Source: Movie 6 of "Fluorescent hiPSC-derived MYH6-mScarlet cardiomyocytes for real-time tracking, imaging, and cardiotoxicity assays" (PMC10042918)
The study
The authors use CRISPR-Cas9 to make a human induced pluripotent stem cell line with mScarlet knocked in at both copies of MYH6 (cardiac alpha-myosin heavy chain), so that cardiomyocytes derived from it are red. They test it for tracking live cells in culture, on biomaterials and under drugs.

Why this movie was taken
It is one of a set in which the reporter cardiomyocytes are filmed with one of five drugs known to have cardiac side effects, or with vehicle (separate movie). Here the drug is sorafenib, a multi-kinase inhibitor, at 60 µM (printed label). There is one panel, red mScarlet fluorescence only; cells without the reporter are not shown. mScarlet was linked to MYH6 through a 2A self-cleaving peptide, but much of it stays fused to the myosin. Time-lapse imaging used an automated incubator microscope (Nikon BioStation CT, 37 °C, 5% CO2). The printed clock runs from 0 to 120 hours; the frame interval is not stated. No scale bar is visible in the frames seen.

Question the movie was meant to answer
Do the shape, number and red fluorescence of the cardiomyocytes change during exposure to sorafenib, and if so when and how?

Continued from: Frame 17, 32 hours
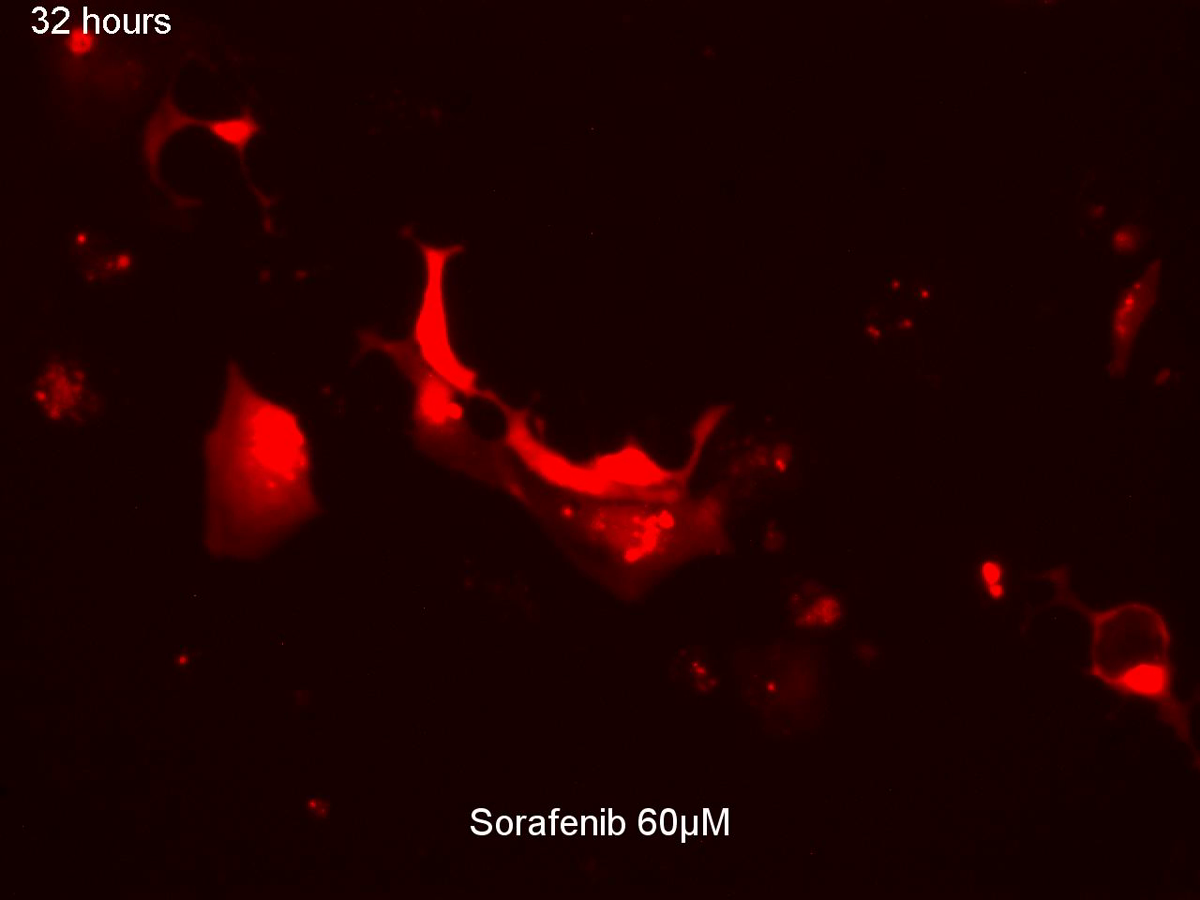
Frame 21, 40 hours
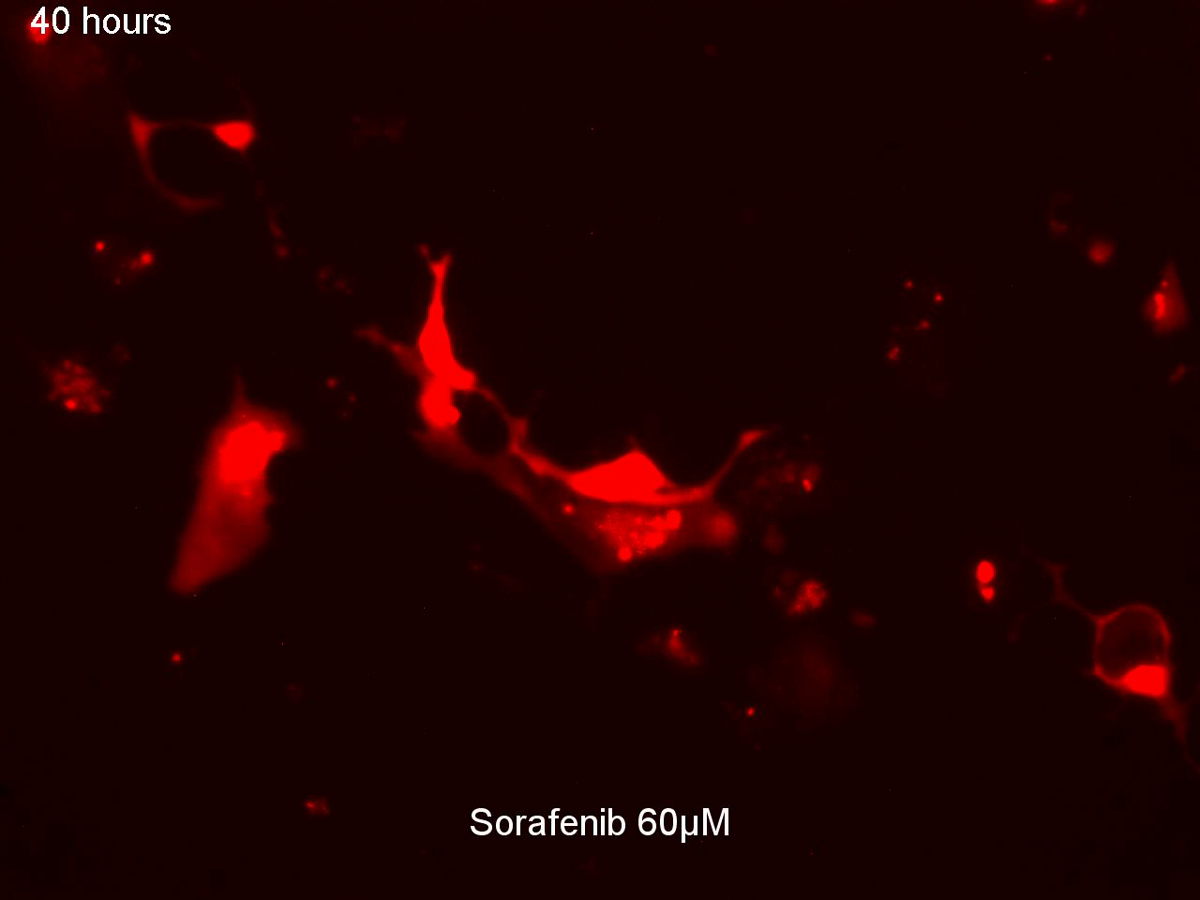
The cardiomyocytes are drawing cytoplasm out of their processes and into compact bodies, a gradual contraction with no attached cell lost. The most loaded cell's two-cornered end thins to a small fork while its body bulges. Beyond it, the bright arm empties to a strand as one thick body fills, so the two cells I counted there may be a single cell. Brighter bodies probably reflect greater thickness rather than new MYH6 expression. The hole widens steadily as its borders thin, favouring a gap between cells under tension over a vacuole.

The cell below withdraws its lower point and gathers mScarlet into globules. The lone cell first hollows its group-facing side and thins its upper corner, then extends a new point away from the group, leaving a ragged retreating edge. That polarity suggests crawling, which needs ATP. The small upper cell rounds its body and leaves its former arm as beads. The vacuolated cell changes little, its processes thinning further. In the vehicle movie the central group also draws in over the first 32 hours, by about 14% of its area, but regains part of that by 40; here the group keeps shrinking. Gradual sorafenib injury would fit the difference, with only one field each to judge by.

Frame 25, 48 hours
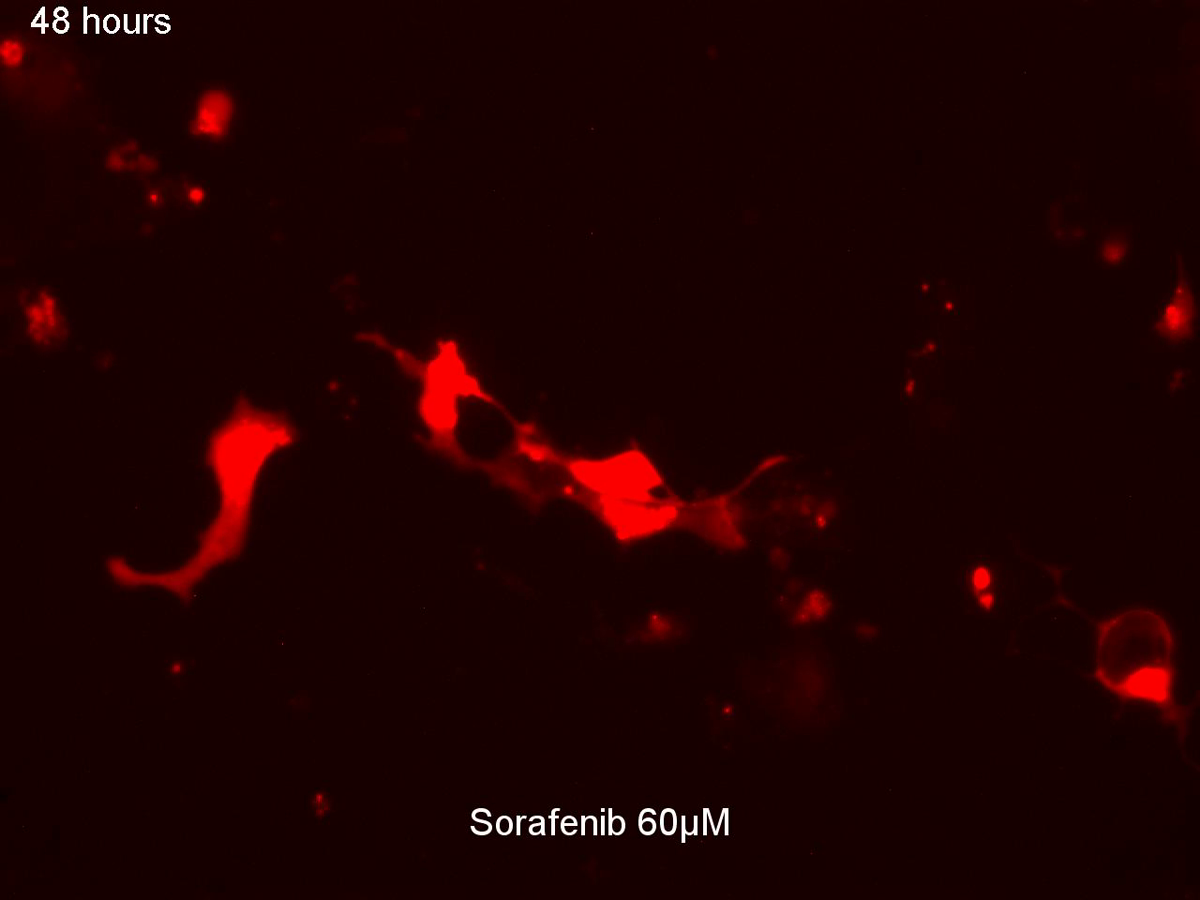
The small upper cardiomyocyte collapses suddenly. It still holds its thin, ring-like arms at 44 hours, but by 48 hours they are gone and it is a blunt, uneven body with a clump left at its former corner. Loss of its anchors and probably early death fit best, though retained mScarlet means the body has not simply leaked.

The other cells keep contracting. The most loaded cell holds its forked column through 44 hours, only slightly shortened, then pulls it into the thick body within four hours, as tension would do once adhesions fail. The cell below loses its lower spread area while its globules merge into one dense mass, so crowding into a thicker body probably explains its brightness better than new synthesis.

The lone cell narrows its skirt to a curved stalk by 44 hours, then ends in a two-tipped foot, its footprint shrinking by about a fifth over these eight hours. It is still extending, so not yet ATP-depleted, although narrowing now outweighs spreading. The vacuolated cell keeps its rim and clump as its processes go on thinning. No spread cell collapses in the vehicle movie by this time, so increasing sorafenib injury is plausible, though not proved by one field.

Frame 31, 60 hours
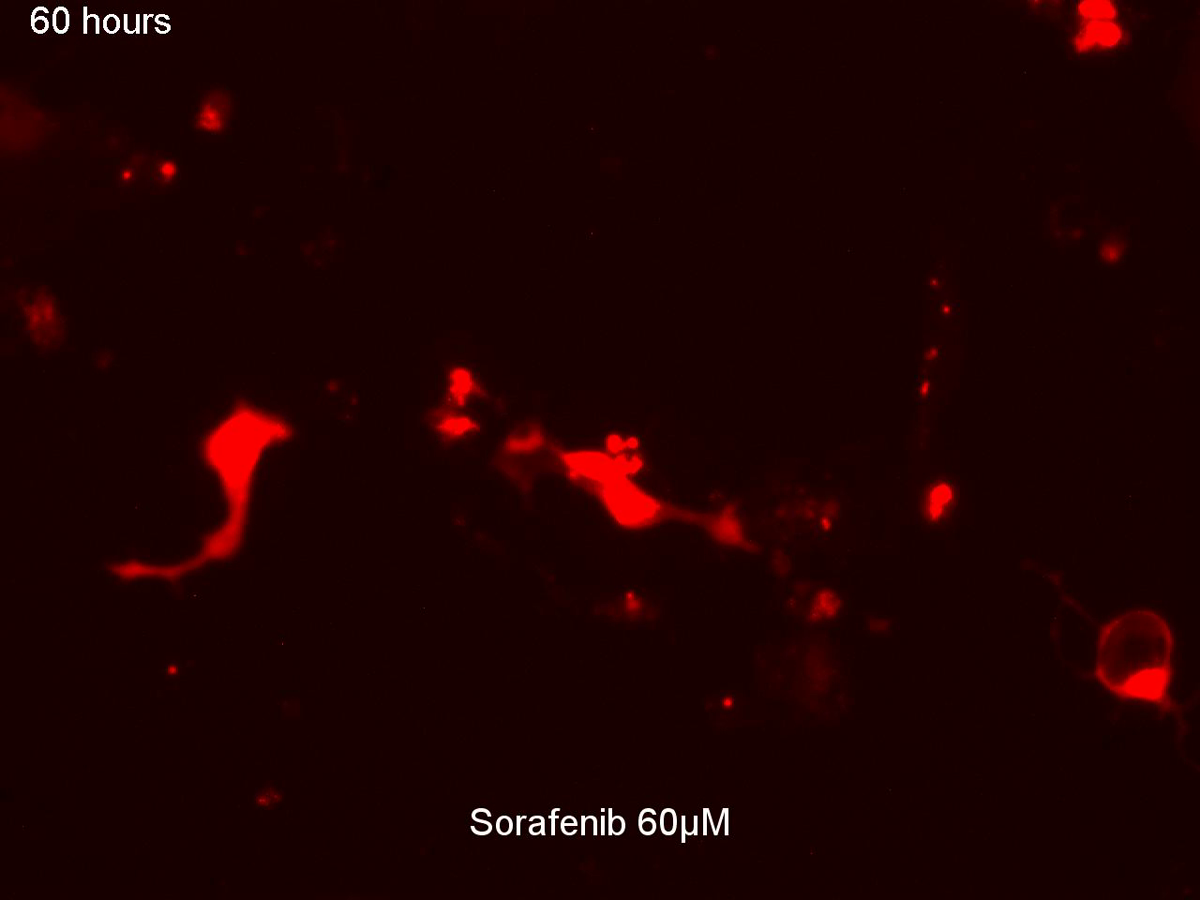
The central group breaks apart between 52 and 56 hours, the clearest burst of probable death so far. Its cell facing the lone cardiomyocyte first pinches into two lumps by 52 hours; by 56 its strand and the hole's borders are gone, leaving two ragged, isolated fragments. The hole was therefore bounded by thin processes that failed with this cell.

Over the same four hours, the thick central body loses its upper half, and a cluster of small round beads appears on that flank. Beads that keep mScarlet fit sealed apoptotic bodies better than rupture, although blebs of a dying cell would look similar. The dim neighbour loses its curved process and narrows to a thin link. On the body's other side a dim, pointed piece with a bright cap stays attached.

From 56 to 60 hours the group is nearly still, so its survivors have probably lost motility. That is not true of the whole field: a faint, granule-bearing cell at some distance stretches into a long, thin strip in the same interval, with a compact bright body at its end, although passive pulling could also draw it out. The lone cell thins its stalk but keeps its body, and the vacuolated cell holds. Nothing breaks up in the vehicle movie over these hours, so sorafenib-induced death is the likelier reading; apoptosis after mitochondrial failure is a plausible route that this movie does not measure.

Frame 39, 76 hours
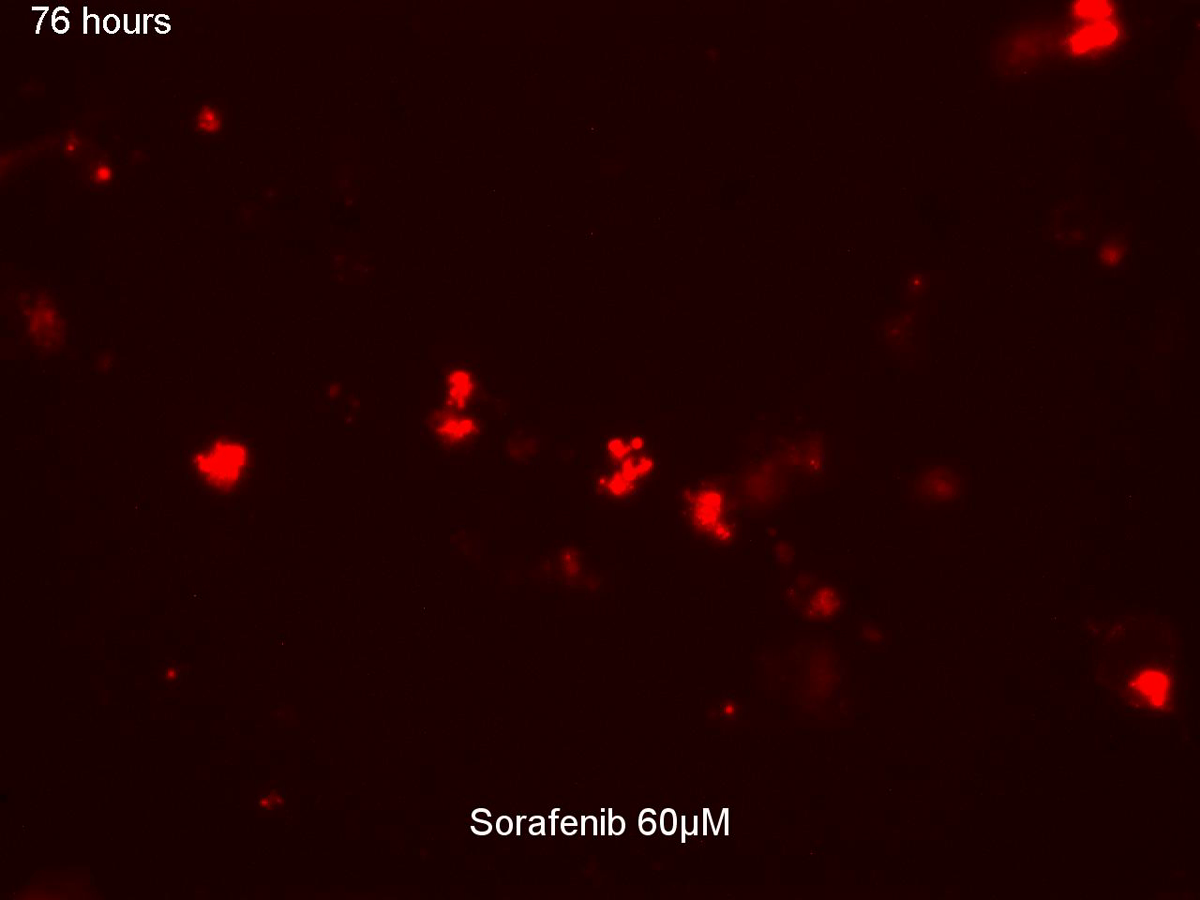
Most of the remaining spread cardiomyocytes die one at a time, each abruptly after hours of near-stillness. Between 60 and 64 hours the vacuolated cell loses its bright rim and processes but keeps a dense, smaller clump. A faint ring remains, so membrane leakage of soluble mScarlet, with fused or aggregated protein left behind, fits better than simple deflation. It had been drawing in its margins for two days, so its lasting rim was not resistance.

In the group, more of the thick body breaks into beads by 64 hours, and the dim capped piece beside it loses its cap and fades to a flat ghost, again as leakage would look; by 72 it has shrunk to one bright dot, which is faint by 76. The rest of the body holds through 68 hours, then by 72 its smooth outline and link are replaced by a lobed mass near the link's outer end, probably contraction toward a last anchor. Between 72 and 76 hours the lone cell, its stalk still out at 72, collapses to a ragged lump with under a third of its area, and the faint stretched cell pulls back to a small remnant. Retained mScarlet and lobed shapes suggest apoptosis, perhaps followed by leakage as the small upper cell's remnant fades, though drifting out of focus could also dim it.

Vehicle cells stay spread over these hours, so the deaths probably reflect sorafenib. Cells crossing an energy threshold at different times would explain the staggering, but that remains a guess.

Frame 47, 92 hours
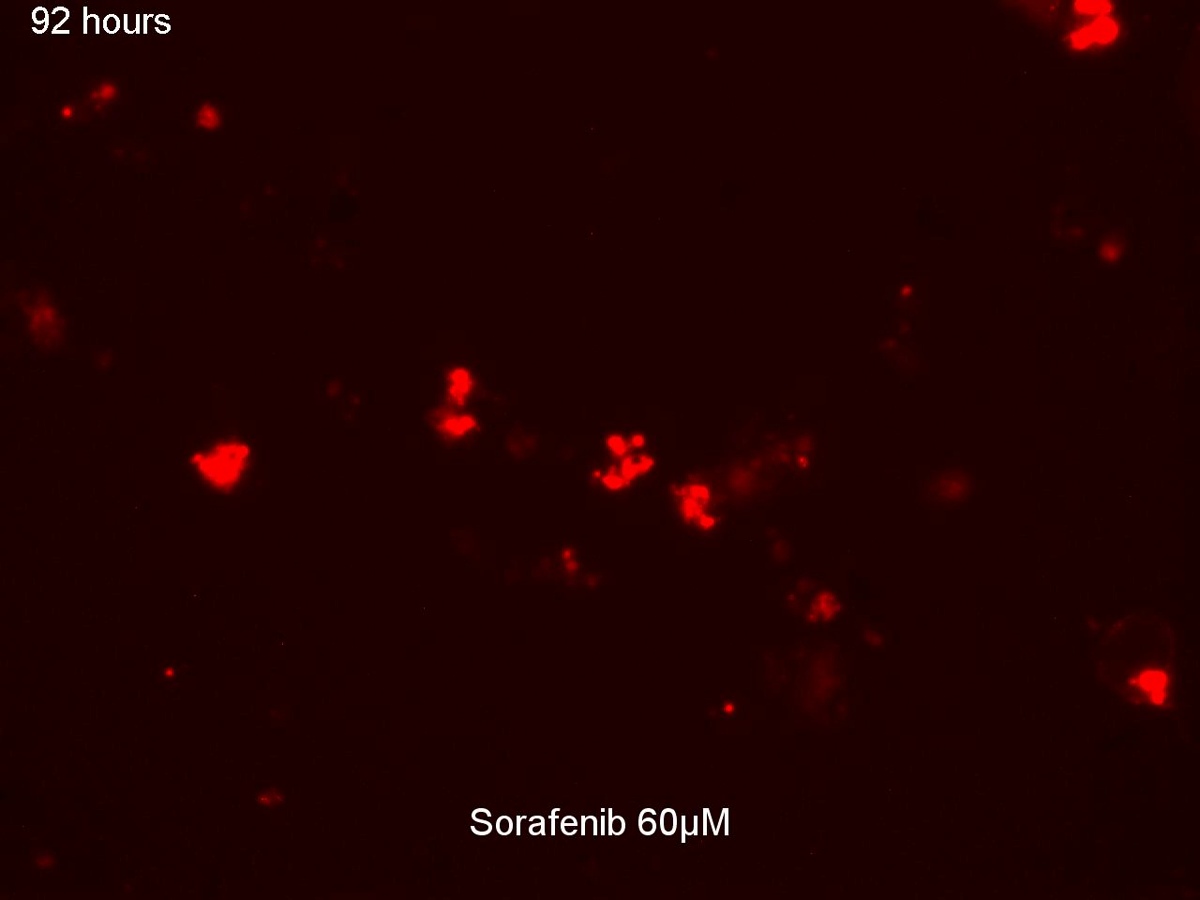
The cardiomyocytes I have followed are now mostly static remains: over 16 hours none re-spreads or extends a process, so the central death phase is essentially over. The beaded body keeps almost the same arrangement and brightness. Beads this stable could be sealed apoptotic bodies or insoluble, myosin-fused mScarlet, so persistent reporter no longer indicates living cells. The vacuolated cell likewise keeps its clump and faint ring. Without phagocytes in the culture, which I assume here, such remains would linger.

Small changes continue. The lobed mass creeps toward the beaded body and breaks into clearer lumps, while the lone cell's remnant becomes more angular by 84 hours and then holds. Slow shrinkage or fragmentation fits better than recovery.

One possible survivor outlasts the others: a dim process reaching in from the field edge persists at 80 hours and is gone by 84, with its neighbouring granules displaced. Retraction or late death could explain this. Vehicle cells over the same hours stay spread and keep changing shape, so stillness here is not just an ageing culture.

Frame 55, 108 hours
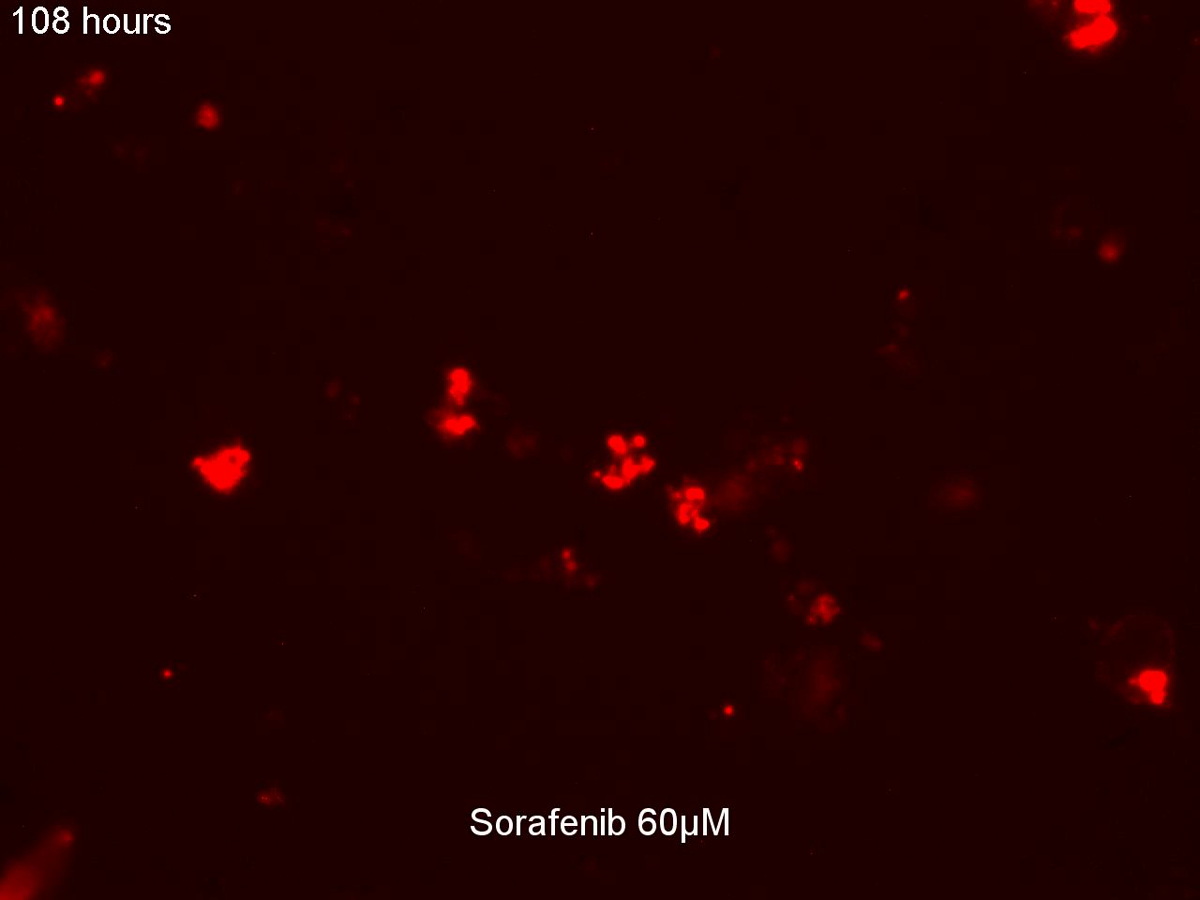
Most cardiomyocytes in view remain inert: over these 16 hours the beaded body, the lone cell's remnant and the vacuolated cell's clump with its faint ring keep almost the same form and brightness. Such persistence fits sealed bodies or insoluble myosin-fused mScarlet left by dead cells. The lobed mass separates slightly further into beads as a dim neighbouring body shifts toward it, probably slow fragmentation and settling.

The exception is a cardiomyocyte, or part of one, that enters at the field corner. Nothing like it is there at 100 hours; its edge appears by 104, and a tapered body filled with diffuse mScarlet reaches well inside by 108. A small speck that had lain still in that corner now sits at its tip and has been carried inward. Retained soluble reporter and an elongated form suggest a surviving motile cell. A loosened cell swinging or drifting in would look similar, and entry from outside is not new MYH6 expression. If it re-spreads or crawls, survival under sorafenib becomes more likely.

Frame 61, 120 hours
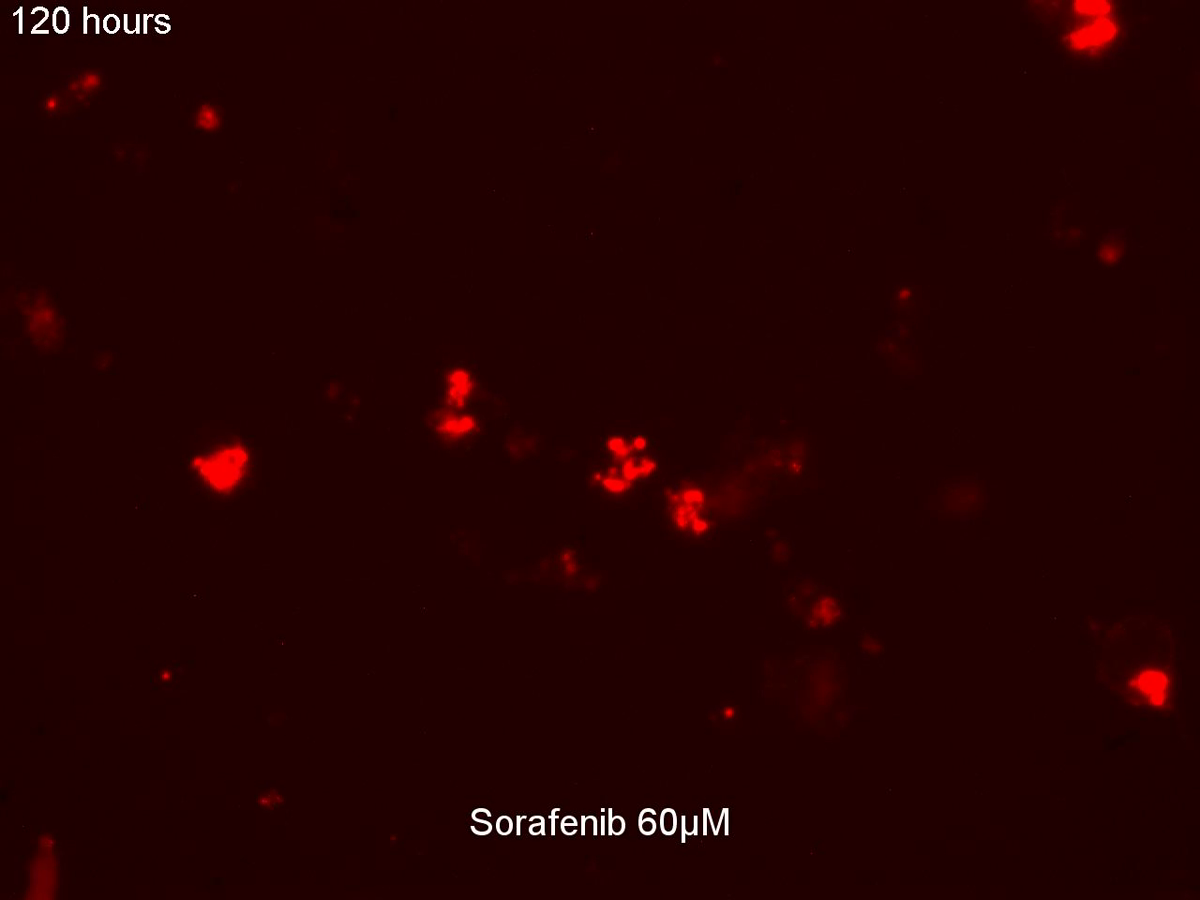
By 120 hours the cardiomyocytes I followed are still inert. The beaded body, lobed mass, lone cell's remnant and vacuolated cell's clump with its faint ring barely change over 12 hours, as dead, sealed or insoluble myosin-bound material would.

Only the corner cell moves appreciably. Its slanting, tapered body pushes its tip a little farther inward by 112 hours, then curves and withdraws through 116 to a slim, dimmer column at 120, with about half the visible area it had at 108. The speck at its tip goes in and comes back with it, so the tip itself advanced and retreated. Extension followed by retraction fits a living, anchored cell with a largely intact membrane, which its diffuse mScarlet also suggests; a loosened cell rocking on an attachment outside the field remains possible. It never spreads inside the field, so survival under sorafenib stays unsettled.

Overall, the cells contracted through the first two days, mostly collapsed between about 44 and 76 hours, then left bright remains. Shape and spread area therefore reported death better than fluorescence. Vehicle cells kept their spread area and reporter to 120 hours, so sorafenib is the likely cause, within the limits of one field each.

